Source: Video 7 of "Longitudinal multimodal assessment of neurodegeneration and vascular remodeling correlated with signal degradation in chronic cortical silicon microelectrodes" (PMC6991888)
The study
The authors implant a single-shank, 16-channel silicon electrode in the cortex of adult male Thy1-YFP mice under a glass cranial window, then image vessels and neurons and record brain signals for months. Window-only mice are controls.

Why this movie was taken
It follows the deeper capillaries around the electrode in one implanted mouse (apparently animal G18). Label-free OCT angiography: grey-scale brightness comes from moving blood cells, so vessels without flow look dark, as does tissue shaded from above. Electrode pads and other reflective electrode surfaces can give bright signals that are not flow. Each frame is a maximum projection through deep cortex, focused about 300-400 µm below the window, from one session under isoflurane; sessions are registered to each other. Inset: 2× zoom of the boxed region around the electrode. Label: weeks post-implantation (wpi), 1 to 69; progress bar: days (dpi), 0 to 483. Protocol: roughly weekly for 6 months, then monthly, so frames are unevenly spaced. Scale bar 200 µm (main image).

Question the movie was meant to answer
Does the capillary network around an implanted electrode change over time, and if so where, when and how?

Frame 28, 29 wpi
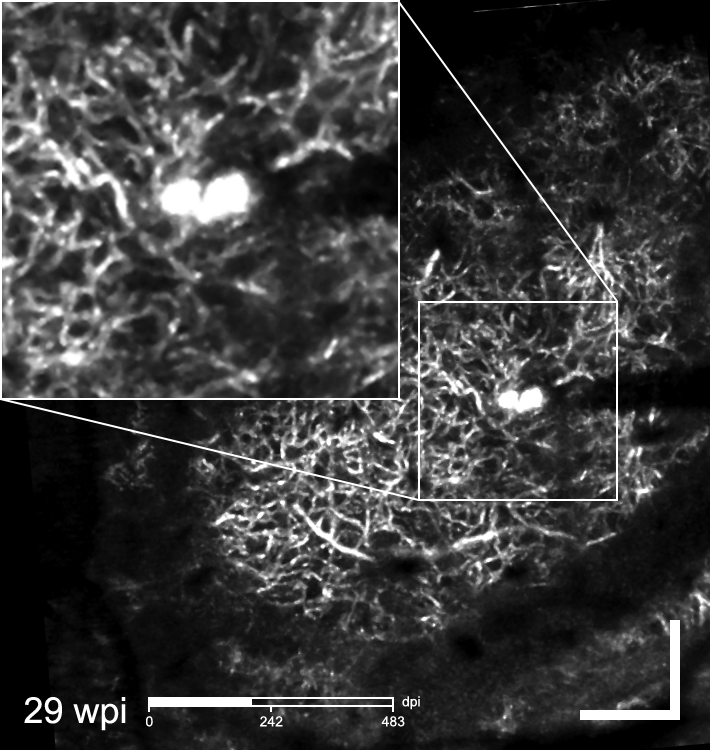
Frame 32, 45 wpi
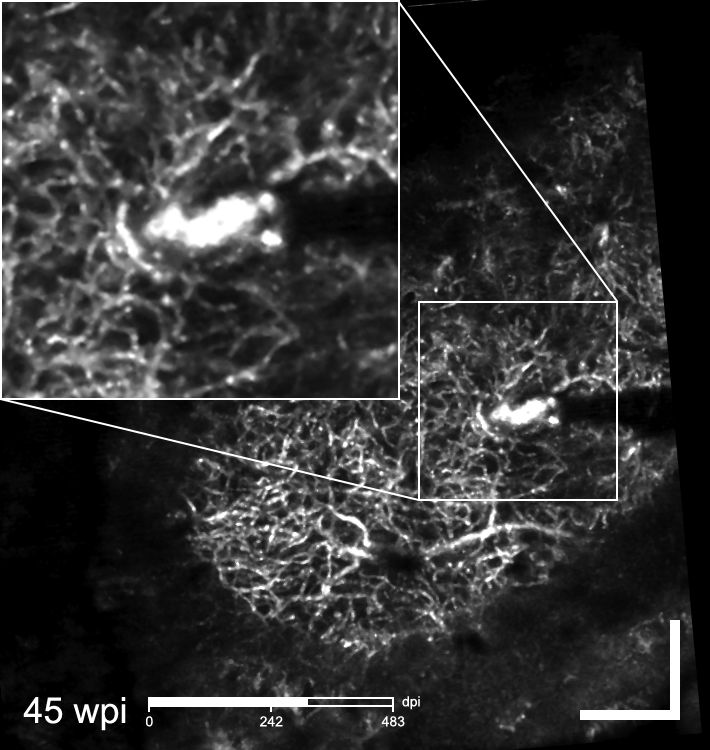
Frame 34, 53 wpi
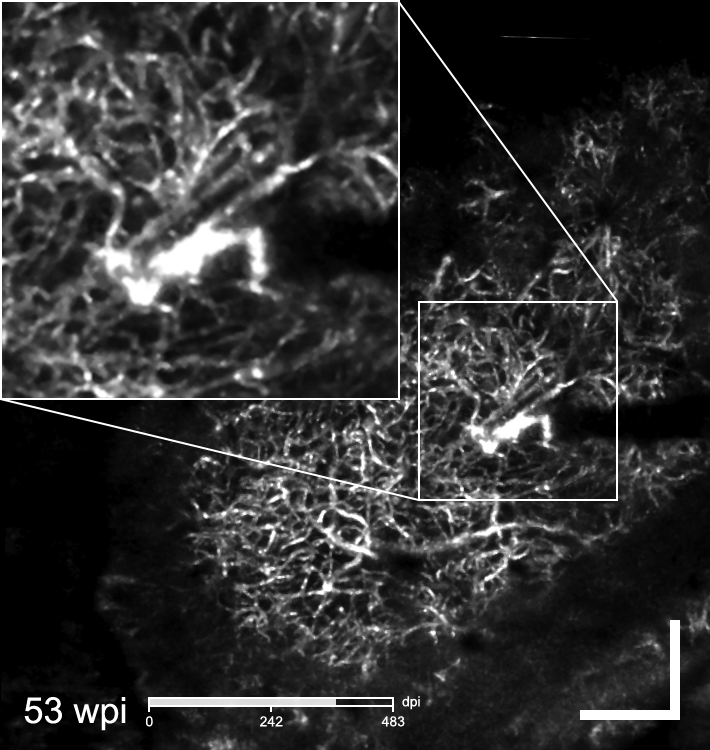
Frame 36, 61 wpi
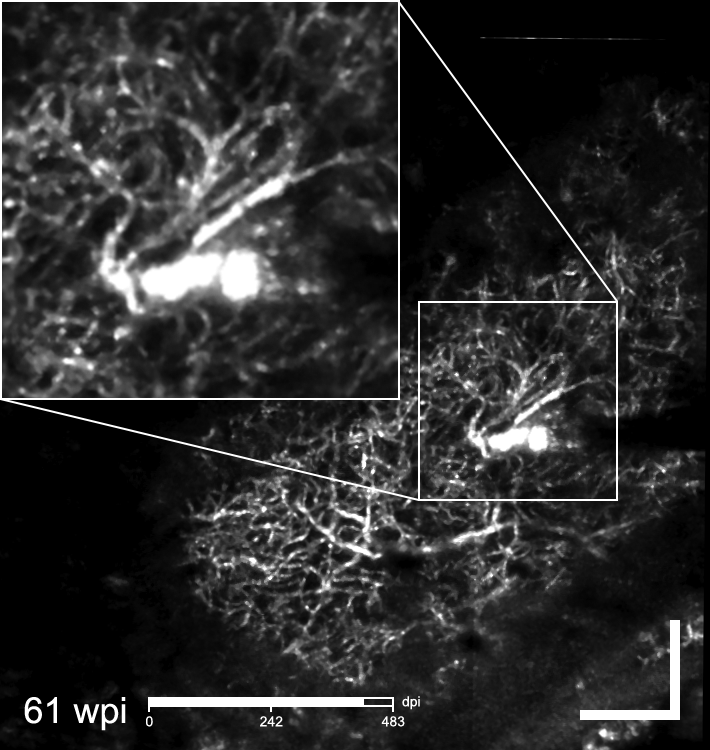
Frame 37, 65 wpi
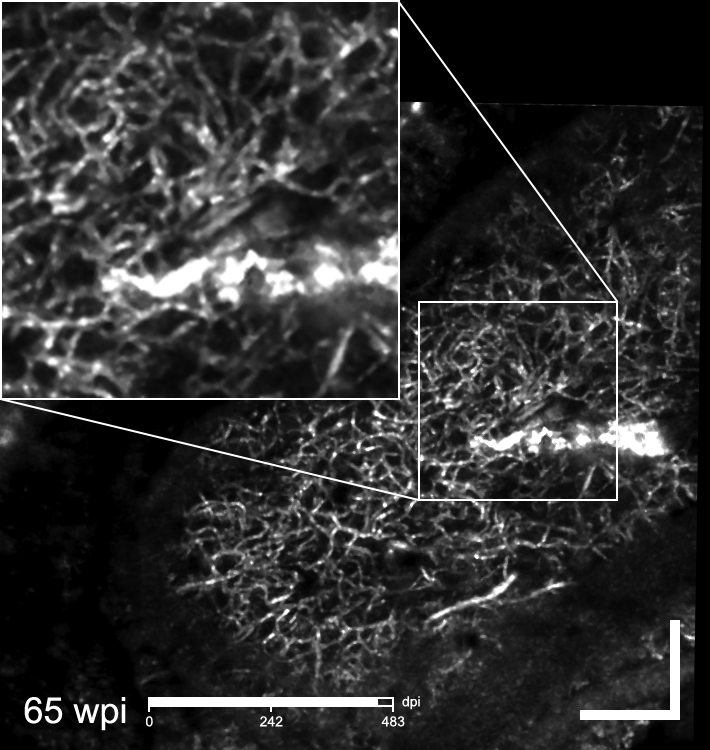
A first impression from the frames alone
Parallel capillaries gather into a fan: several strands join one border vessel, which stretching alone may not explain. Seen: at 29 wpi one bright segment borders the shadow. At 49-61 wpi several long, nearly parallel perfused strands converge on the leading pads, one through a Y-branch, and at 69 wpi the brightest looks double. Inference: pulling the tissue elongates and rotates existing branches, but it should also spread the network along the pull, and a tight bundle needs more. Options are several mesh branches tethered at one scar point, lengthwise splitting of a vessel (intussusception), new vessels guided along the wake, or branches from different depths overlapping in the projection. An increase in strand number along one line, with flow preserved, would separate stretching from growth.

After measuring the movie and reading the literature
Drifting electrode drags nearby capillaries into a fan
In one mouse, as a brain electrode drifted sideways over months, the small blood vessels it left behind lined up into a bundle of 4-5 nearly parallel strands; pulling on existing vessels explains their direction, but one extra visible strand and some extra length are not explained by pulling alone, and the authors had already described the stretching.

First, what could not be tested: strands cannot be followed in depth, tethering is not seen directly, and there is no growth marker. All of this is one mouse.

The fan is real. From 49 to 61 weeks after implantation, capillaries behind the drifting electrode form 4-5 near-parallel strands converging on the pads. Local alignment rises from about 0.35 to 0.46-0.55, above the 99th percentile (0.39) of a window-only animal. Within its own movie it is only near the 95th percentile, and by the inset measure it falls back to 0.20 and 0.34 in the last two frames. The other implanted animal filmed at this depth lost flow in the wake instead.

Is stretching enough? For direction, yes. From 41 to 61 weeks the pads moved 68 µm. All 8 tracked tissue anchors were left behind; the two directly behind the fan give stretches of 1.36 and 1.63, the other six 1.08-1.49 with several weak matches. Stretches of 1.36-1.63 turn the border vessel from 23-27° to 31-49°; 31-48° was measured. Spreading is expected under a simple pull, but a tether point also makes strands converge, and the bundle narrows from 70 to 49 µm towards the pads.

For number and length, not fully. Between the same two landmark strands, about 70 µm apart, the count goes from 3.3-3.6 at 37-49 weeks to 4.0-4.4 at 53-61 weeks. Normalising contrast keeps a rise of nearly one strand (3.0-3.3 to 3.9-4.0). The border vessel's visible 168 µm exceeds the 87-108 µm that stretch predicts, and it does not thin. Uncovering from glare and shadow, or depth overlap in the 200 µm projection, could explain these. So could a little growth. The doubled strand at 69 weeks is probably two strands already separate at 61 weeks, and it follows an abrupt change in distant tissue (match 0.13).

The source paper already reports the phenomenon: stretching, possible adhesion and hooking, with the fan in Fig. S4. It contradicts itself on direction ('parallel' in S4, 'perpendicular' in the Video 7 caption); the strands lie about 30° from the drift line in Fig. S2. Fig. 10 shows a glial scar in this animal, without vessel staining. Oriented capillary regrowth towards a lesion is known (PMC7152803). Traction remains most likely, about 70%; tracing the stored volumes would decide.

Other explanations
1. New vessels guided along the wake, added to the pulled ones: about 13%. For: the nearly one-strand rise that survives normalisation, the unexplained border length, no thinning, and a precedent in mouse cortex of capillaries re-orienting towards an ischaemic centre (PMC7152803). Against: the rise is small, coincides with brighter frames, and strands could be uncovered from pad glare; peaks at 41 and 49 wpi look alike in one profile.

2. Overlap of strands from different depths: it must contribute, since the projection is 200 µm thick; alone, about 10%. Against: order is raised in four successive sessions as the electrode moves.

3. Lengthwise splitting (intussusception): about 3%. For: a double strand at 69 wpi. Against: two separate strands already sat there at 61 wpi, and the 69 wpi frame follows the plane or tissue jump. Pillars cannot be resolved.

4. Electrode reflection: about 1% for the whole fan. Against: strands join the mesh outside the shank. Signal on the pads cannot be read as flow.

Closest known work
PMC6991888 (source; passages, figures and supplement opened): same animal, same fan, explained as stretching, hooking and possible adhesion. What is left as new is only the measurement: stretch is enough for direction, and falls short for border length and by nearly one strand.

PMC7152803 (passages opened): OCT angiography of mouse cortex; structure-tensor analysis shows capillaries aligning towards a photothrombotic lesion over 28 days, read as organised new growth. Same alignment towards a focus; no moving implant, shorter time.

PMC13689752 (passages opened): pericytes and new vessel formation around cortical electrodes over 4 weeks; no stretched bundle in the passages read.

PMC8770436 (abstract only): modelled tissue strain from implant micromotion; no vessels.

PMC11354496 (abstract only): review of angiogenesis types including intussusception.

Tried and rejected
- The 1.75-fold stretch in my first draft came from two hand-read points; tracking all 8 anchors gave 1.08-1.63, so it was replaced and the prediction rerun.
- My first draft put the rise in strands down to contrast; normalised profiles keep the rise, so that claim is withdrawn.
- Coherence at automatically found tips locked on to wrong blobs; replaced by fixed windows.
- The first main-image null was inflated by mask edges; replaced.
- Shadow-row tracking fails at 65-69 wpi.
- Block tracking below the electrode was erratic (0.32-0.78) and not used.
- Movie pad displacement from frame 2 to 36 (y 121 to 273) exceeds the printed 88.2 µm; different pads lit or a scale mismatch, not pursued.
- Five searches found no other capillary fan behind a migrating electrode; they match titles and abstracts only.

